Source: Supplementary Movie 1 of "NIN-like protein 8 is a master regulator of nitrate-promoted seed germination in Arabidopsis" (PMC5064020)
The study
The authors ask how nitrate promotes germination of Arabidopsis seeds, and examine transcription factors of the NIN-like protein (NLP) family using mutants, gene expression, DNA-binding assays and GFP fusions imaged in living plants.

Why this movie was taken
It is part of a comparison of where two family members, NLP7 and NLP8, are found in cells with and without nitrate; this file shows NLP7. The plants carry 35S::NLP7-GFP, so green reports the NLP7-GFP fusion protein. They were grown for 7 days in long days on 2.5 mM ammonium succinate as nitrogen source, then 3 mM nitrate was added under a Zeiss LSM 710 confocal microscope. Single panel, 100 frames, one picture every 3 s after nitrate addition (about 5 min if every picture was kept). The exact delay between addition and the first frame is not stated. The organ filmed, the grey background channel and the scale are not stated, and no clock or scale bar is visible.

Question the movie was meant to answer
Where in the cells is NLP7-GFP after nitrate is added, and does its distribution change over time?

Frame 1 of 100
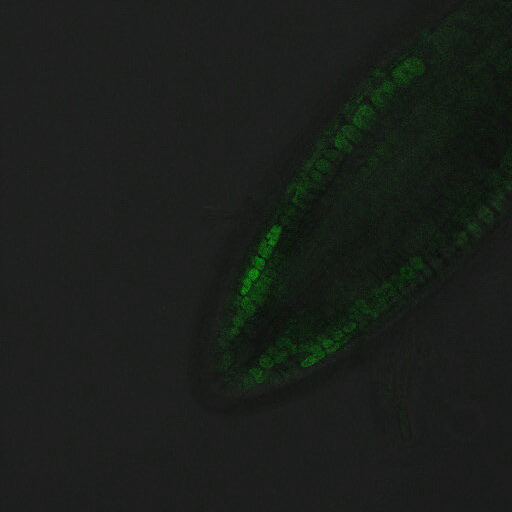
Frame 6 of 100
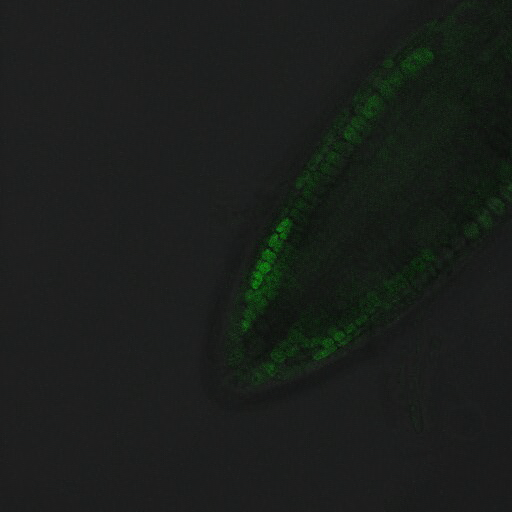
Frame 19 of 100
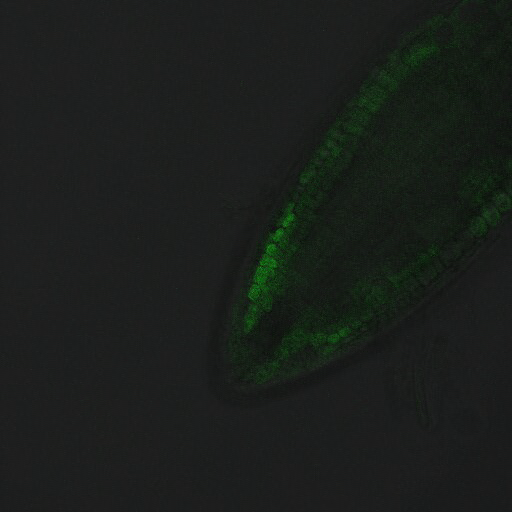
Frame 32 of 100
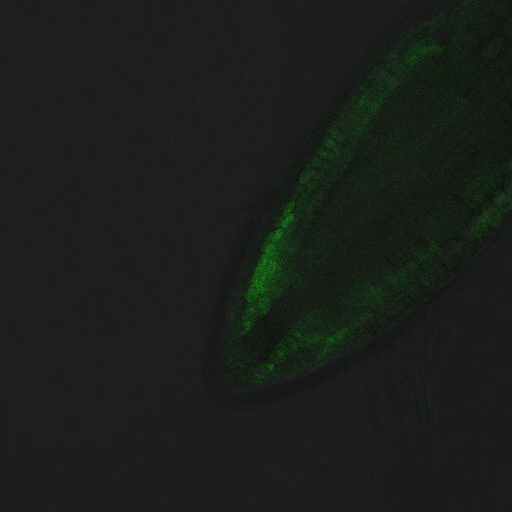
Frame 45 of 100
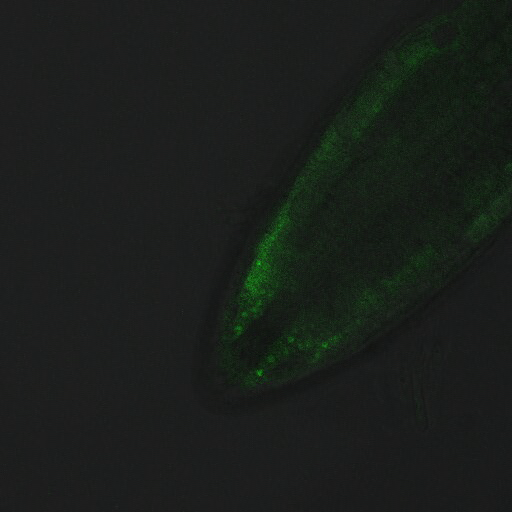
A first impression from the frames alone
Filled cells give way to compact bodies and rings, and filled cells do not clearly return as new cells enter focus. Seen: early sharp sections (frames 1-15) show cells filled nearly to their walls. Later sharp sections (about frame 54 on) show compact bodies or rings on both flanks. The drifting section samples different cells over the last two minutes, yet these also come in as rings or spots. Established: nitrate retains NLP7 in nuclei within minutes. Inference: if drift alone caused the change, some later sections should show sharp, filled cells again, so a real population-wide relocation is favoured. The blurred stretch around frames 26-43 hides the transition itself, and a one-way focal drift from cytoplasm-rich to nucleus-rich levels or layers remains a rival.

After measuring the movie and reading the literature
Tagged NLP7 gathers into small bodies after nitrate
In the one root tip filmed, the green-tagged protein NLP7 first fills the outer cells and, roughly two to four minutes into the film, appears as small discs and rings that are probably nuclei, as the source paper already says, although the root drifts out of its first focal plane at the same time.

NLP7 switches on nitrate-response genes. It is reported to sit mainly in the cytoplasm without nitrate and to be held in the nucleus when nitrate arrives. This movie was made to show that in one root tip, and what it shows agrees, though it cannot prove it alone: it has no mock addition, no nuclear marker, no z-stack and no second root.

In the first frames the outer cells on both flanks are green nearly to their walls. From about frame 45 the green appears in small bodies, and by frame 70 some are plainly rings to the eye. Strong compact objects rise from 2.5 per frame in frames 21-30 to about 25 after frame 60; large ones fall from 13.6 to 6-8 and do not recover. The early count of compact objects was 7.2, not zero, and one basal region stays blurred to the end. An automatic ring score failed to separate early from late (4 of 51 at frame 1, 5 of 51 at frame 100), so rings rest on inspection.

The main rival is focus. The root moves over a range of 81 pixels during the film, and the transition falls in its blurriest stretch. Real relocation should take light from around a nucleus as the nucleus brightens; a body drifting into focus need not. I tested this. The centre brightened while its surround dimmed at 21 of 34 onsets, and the surround dimmed at 26 of 34. For NLP8, reported as always nuclear, both happened at 4 of 14. That favours relocation, but 13 of 34 onsets do not show it, NLP8 is much dimmer and drifts little, and earlier cell positions were extrapolated. The first reader's argument, that fresh cells arrive already ringed, is partly right: 37 of 54 tracks start at frame 55 or later, but a late start may be a cell arriving or a cell changing.

I put nuclear retention caused by nitrate at about 80% and focal drift alone at about 15%. That the bodies are nuclei, and that nitrate is the cause, are inferences supported by the paper's guard cells in chloride and nitrate (Fig. 6b).

The paper cites this movie for this conclusion: NLP7-GFP nuclear within a few minutes. No supplementary figure adds to it, and later papers repeat it. A hint that bodies appear first near the tip is not monotonic and could be focal tilt. The finding is ordinary and already in print; the counts and the caution about drift are all that is added.

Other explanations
1. One-way focal drift from cytoplasm-rich to nucleus-rich levels, as the sole cause (about 15%). For: large drift and blur at the transition; 13 of 34 onsets without exchange; late starts of most tracks; no z-stack. Against: surround dims at 26 of 34 onsets, versus 4 of 14 in NLP8; filled cells do not recover; early planes would have to miss most nuclei on both flanks (inference, not measured: compression prevented a test of early nuclei).
2. Relocation caused by the act of addition (flow, osmotic or other stress) rather than nitrate (about 4%). Untested in the movie; Fig. 6b against it.
3. Compression or display artefact (about 1%). Block artefacts do ring bright spots and may exaggerate rings, but bodies persist as tracks, median 23 frames.
4. Bleaching or new synthesis: no sign of a matching monotonic loss or rise in green, but the section changes, so this is weak evidence.

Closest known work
Nearest opened: PMC5064020, same movie, same conclusion. What is left as new: only per-track numbers and the warning about drift.
PMC9310391 (opened): states that NLP7 is cytoplasmic under nitrate deficiency and relocates in a few minutes; own imaging at 1 h. 
PMC7052136 (opened): states nuclear localization within minutes, through phosphorylation; uses induced import in isolated cells. 
PMC13210779 (review, opened): retention within minutes, with maximum at 30-60 min. 
PMC13038591 (opened): search words not matched. PMC10450734 (opened): nitrate biosensor in root-tip nuclei, not NLP7. 
Marchive et al. 2013 and Liu et al. 2017, the originals: not opened, known only from the citing papers.

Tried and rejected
- Automatic ring score: negative, and failed its positive case.
- Centre-to-surround ratio at onset: forced by selection (34 of 34 and 14 of 14), so the earlier 1.06 to 3.01 rise is not used as proof.
- Whole-image green total: background median steps between frames 13 and 19.
- Early nuclei by zoom: too compressed to judge.
- Red channel as independent focus measure: contaminated by green compression texture.
- Tip-to-base order: confounded and not monotonic.
- Human blind scoring: not done.
- Seven literature searches did not return Marchive 2013 or Liu 2017.

